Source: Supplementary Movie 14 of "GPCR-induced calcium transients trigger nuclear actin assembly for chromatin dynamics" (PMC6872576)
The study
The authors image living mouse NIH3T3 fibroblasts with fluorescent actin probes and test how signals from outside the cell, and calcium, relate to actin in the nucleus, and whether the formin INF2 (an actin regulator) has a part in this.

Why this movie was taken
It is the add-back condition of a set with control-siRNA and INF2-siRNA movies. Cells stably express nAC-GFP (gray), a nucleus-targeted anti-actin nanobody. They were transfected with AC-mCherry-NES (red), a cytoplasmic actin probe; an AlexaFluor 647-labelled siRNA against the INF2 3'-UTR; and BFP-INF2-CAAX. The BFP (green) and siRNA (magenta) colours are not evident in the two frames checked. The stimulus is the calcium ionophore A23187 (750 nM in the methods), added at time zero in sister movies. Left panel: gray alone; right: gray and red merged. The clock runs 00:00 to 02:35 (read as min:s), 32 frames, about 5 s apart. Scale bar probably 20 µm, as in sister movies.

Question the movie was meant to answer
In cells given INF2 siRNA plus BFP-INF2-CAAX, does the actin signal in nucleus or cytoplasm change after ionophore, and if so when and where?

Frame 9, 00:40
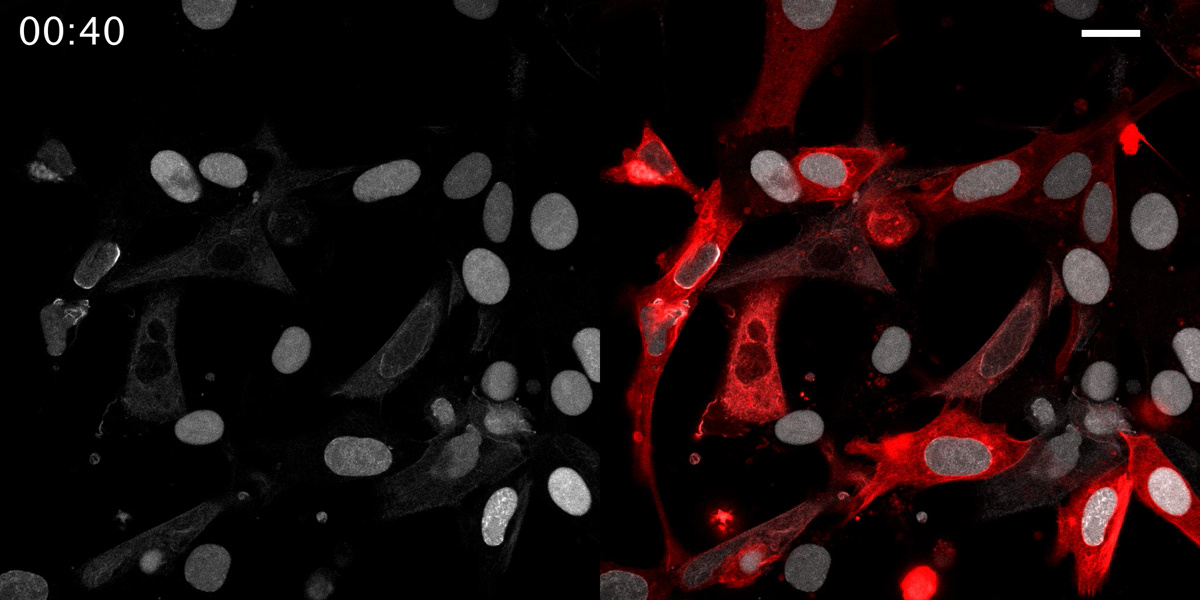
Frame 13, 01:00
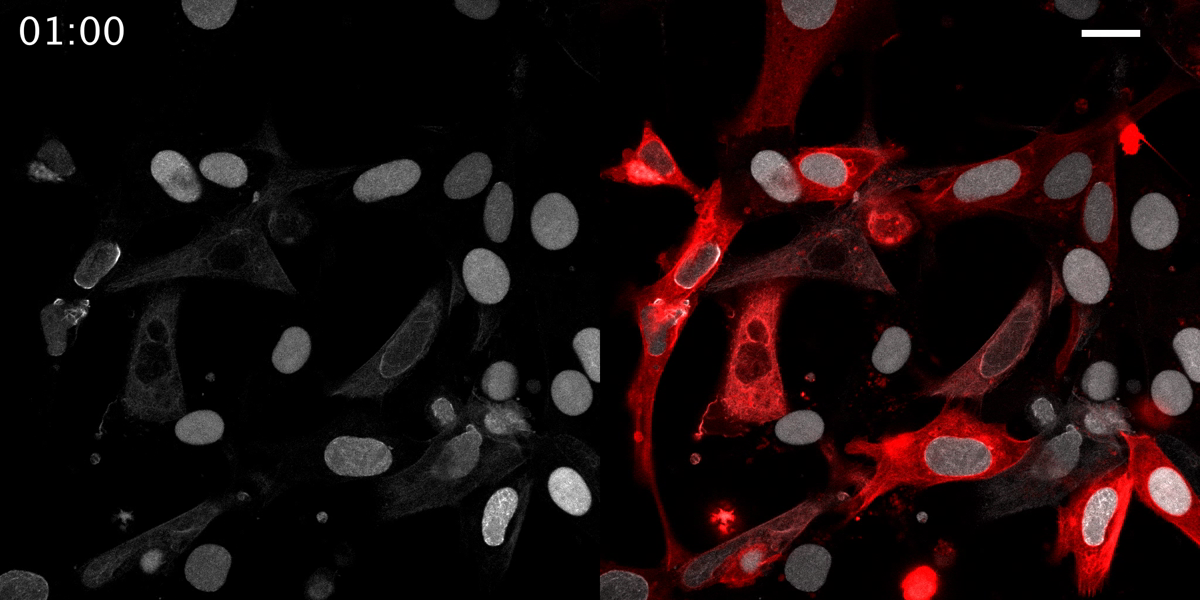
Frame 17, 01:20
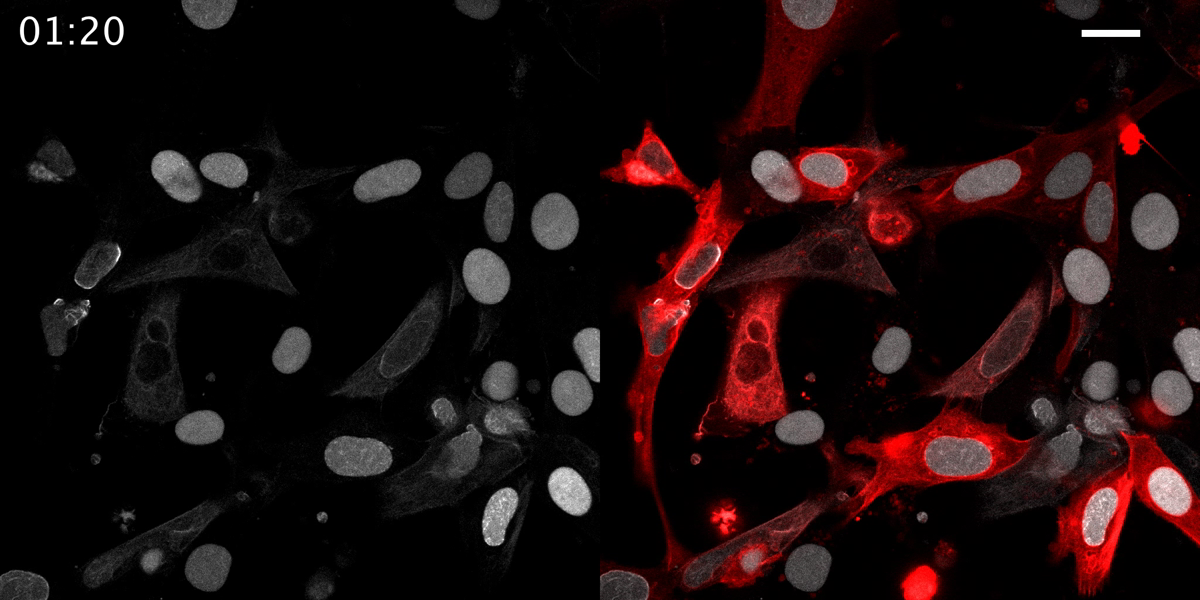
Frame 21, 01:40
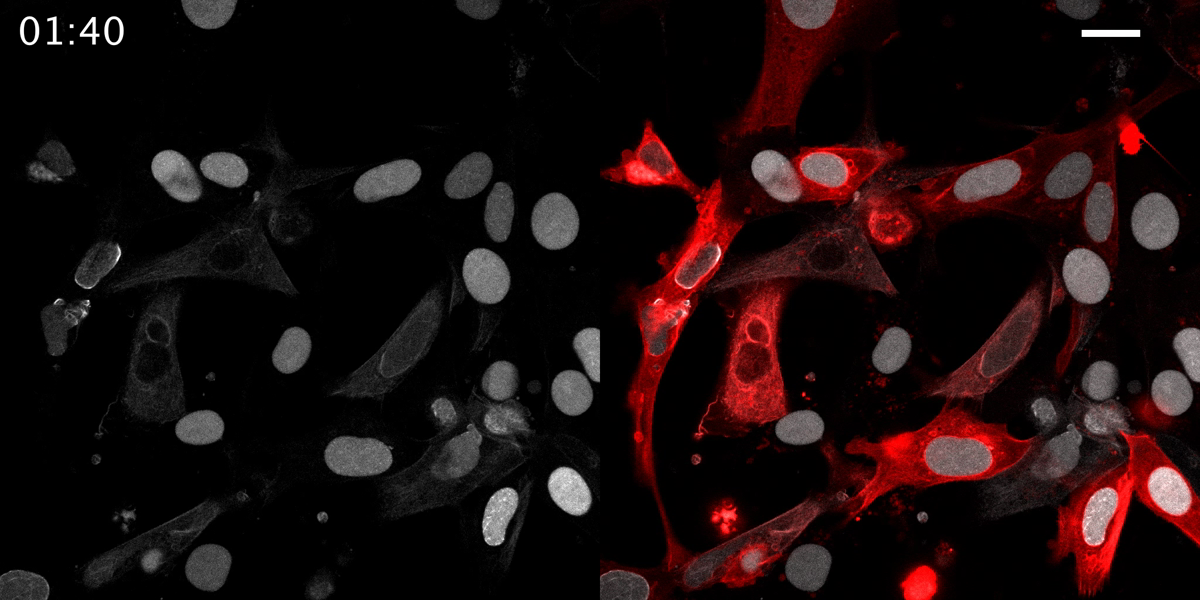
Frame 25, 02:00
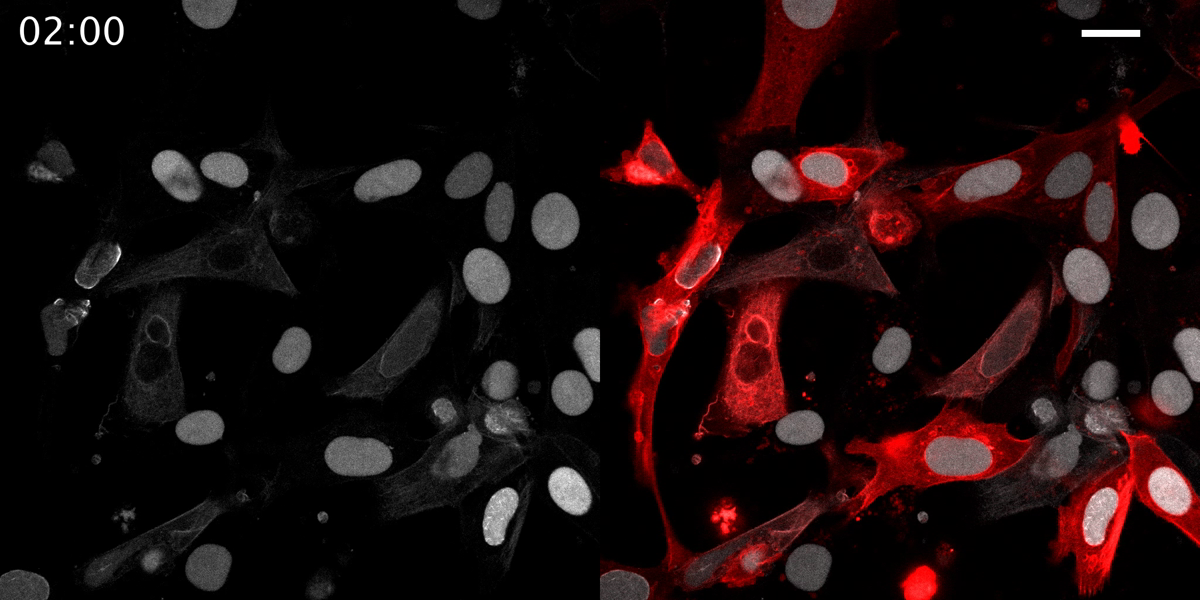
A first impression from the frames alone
Filament bundles stay confined to one lobe while the rest of the same nucleus stays depleted and does not recover. Seen: from about 00:25 thick nAC-GFP bundles form at one end of the lobed nucleus and persist, slightly dimmer, to 02:35. The body dims and barely recovers (over 40% loss by the notes), whereas the tail-side and oval nuclei reset. The bundled lobe is also where AC-mCherry-NES overlies the nucleus from the first frame. Inference: one lobe may act as an actin sink for the whole nucleus. Alternatively its envelope may be folded or leaky, so that nuclear probe decorates cytoplasmic actin there; loss of nuclear probe through a leak would also explain the missing recovery.

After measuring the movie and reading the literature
Lasting actin bundles in one nuclear lobe
In one misshapen cell nucleus out of 22 measured, calcium ionophore makes lasting actin bundles in a side lobe while the rest of the nucleus loses almost half its actin probe and then slowly regains some; the added-back actin builder INF2 is piled up at that lobe, but such pile-ups beside other nuclei did not have this effect.

First, what could not be tested or went against the reading. The movie has one plane and no lamin or inert nuclear marker, so whether the bundles lie inside the envelope, and whether the lobe leaks, is open. And the attractive cause, a local heap of INF2, predicted the site of actin in only 1 of 4 nuclei with one-sided heaps.

What is seen is one nucleus of 22. Before the response, probe fills its body and right-hand lobe smoothly. From 00:20-00:25 thick bundles appear in the lobe and last to the end; a top bleb and a ring at the lobe tip brighten too. The lobe gains about 48% by 01:35 while the body loses 44%. Bleaching, drift and focus do not give opposite changes within one nucleus, and most other nuclei dip only 5-12%.

The claim that the body 'does not recover' is wrong. It rises from 01:35 to the end, regaining a quarter of the loss as the lobe fades (r = -0.96). Depletion is even across the body, as a well-mixed probe drawn by a sink would give. But only 42% of the lost signal is found in lobe and bleb, and the in-plane total falls 17%.

A lasting rim with a depleted interior also occurs in a neighbour and in a control-siRNA nucleus without added INF2. So slow recovery needs neither the lobe nor INF2 overexpression.

Supplementary Fig. 2C shows BFP-INF2-CAAX in the same field: heaped over the lobe, bleb and tip ring, nearly absent at the lower body. This fits local INF2 driving local actin. Yet nucleus 31, with a bright INF2 band along its right side, and nuclei 7 and 28, with end heaps, show no matching local actin, and nucleus 12's rim is weakest where its INF2 looks thickest. These heaps may sit off the envelope; the still cannot say.

A leak is less likely than retention: nearby cytoplasm stays almost free of nuclear probe and the red floor in the lower body rises no more than in intact nuclei. A fold is not excluded, since red saturates on the bundles.

The paper reports INF2-driven filaments from the inner nuclear membrane and scores cells as positive or negative; it does not describe this case. Frog-extract bilobed nuclei and rupture-induced nuclear actin are the nearest relatives. I judge it a single, clear but unexplained example of known biology.

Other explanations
1. Leak or rupture of the lobe, probe decorating cytoplasmic actin (about 20%). For: red overlies the lobe from frame 1; 17% fall of total; trace gray rise in the tail (0.13 to 0.89); lower-body red median 22 -> 30. Against: nearby cytoplasm otherwise 0-1.7; the lower-body red floor rises 13 -> 17 (5th percentile), no more than the red in intact nuclei (14 -> 24, 17 -> 23); the bright rod just outside the lobe, rich in red and INF2, shows no gray bundles by eye; the body refills. An inert NLS marker, the deciding test, does not exist here.
2. Cytoplasmic fold within the optical section (about 15%): red lies over the lobe; the colour test failed because about half the bundle pixels saturate in red. Not excluded.
3. Lamin-poor or chromatin-poor herniation favouring actin (may act together with the best explanation): untested.
4. Bleaching, focus, drift (under 5%): opposite signs in one nucleus and small changes in others.

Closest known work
Nearest opened: PMC6872576 (source; text read): calcium/INF2-driven filaments from the inner nuclear membrane; same system, no lobe-restricted lasting case. 
PMC9377710 (opened, passages): bilobed Xenopus-extract nuclei with more formin-dependent nuclear and rim F-actin in one lobe; differs: steady state, no calcium, actin makes the lobe. 
PMC12583611 (opened, passages): nuclear rupture gives nuclear F-actin plus nAC-GFP loss to cytosol, INF2-independent; it is the leak rival. 
PMC11549082 (opened, passages): SUN2 and INF2 in calcium-triggered nuclear actin; no lobe case. 
PMC5140269 and PMC12868199 (abstracts only): calcium actin reset; INF2-dependent perinuclear rim. 
Left as new: a single-nucleus example of calcium-triggered actin restricted to a lobe and blebs, with measured reversible probe loss from the rest.

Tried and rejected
INF2-position rule: tested in four nuclei with one-sided heaps, held in 1. The sector test finds the known case (nucleus 14: lobe-side sectors 1.32-1.54, others 0.60-0.65). Sector changes in nuclei 5, 6 and 9 are opposed on opposite sides and look like residual drift, not actin; nucleus 8 is a small nucleus beside a bright gray aggregate already present at frame 3 and is uninformative. Red/gray colocalisation fails through saturation. First siCtrl measurement picked background, redone. Distance gradient: none. Micronucleus change too small to use. Searches for calcium/INF2 actin in lobes, blebs or herniations found no such case.

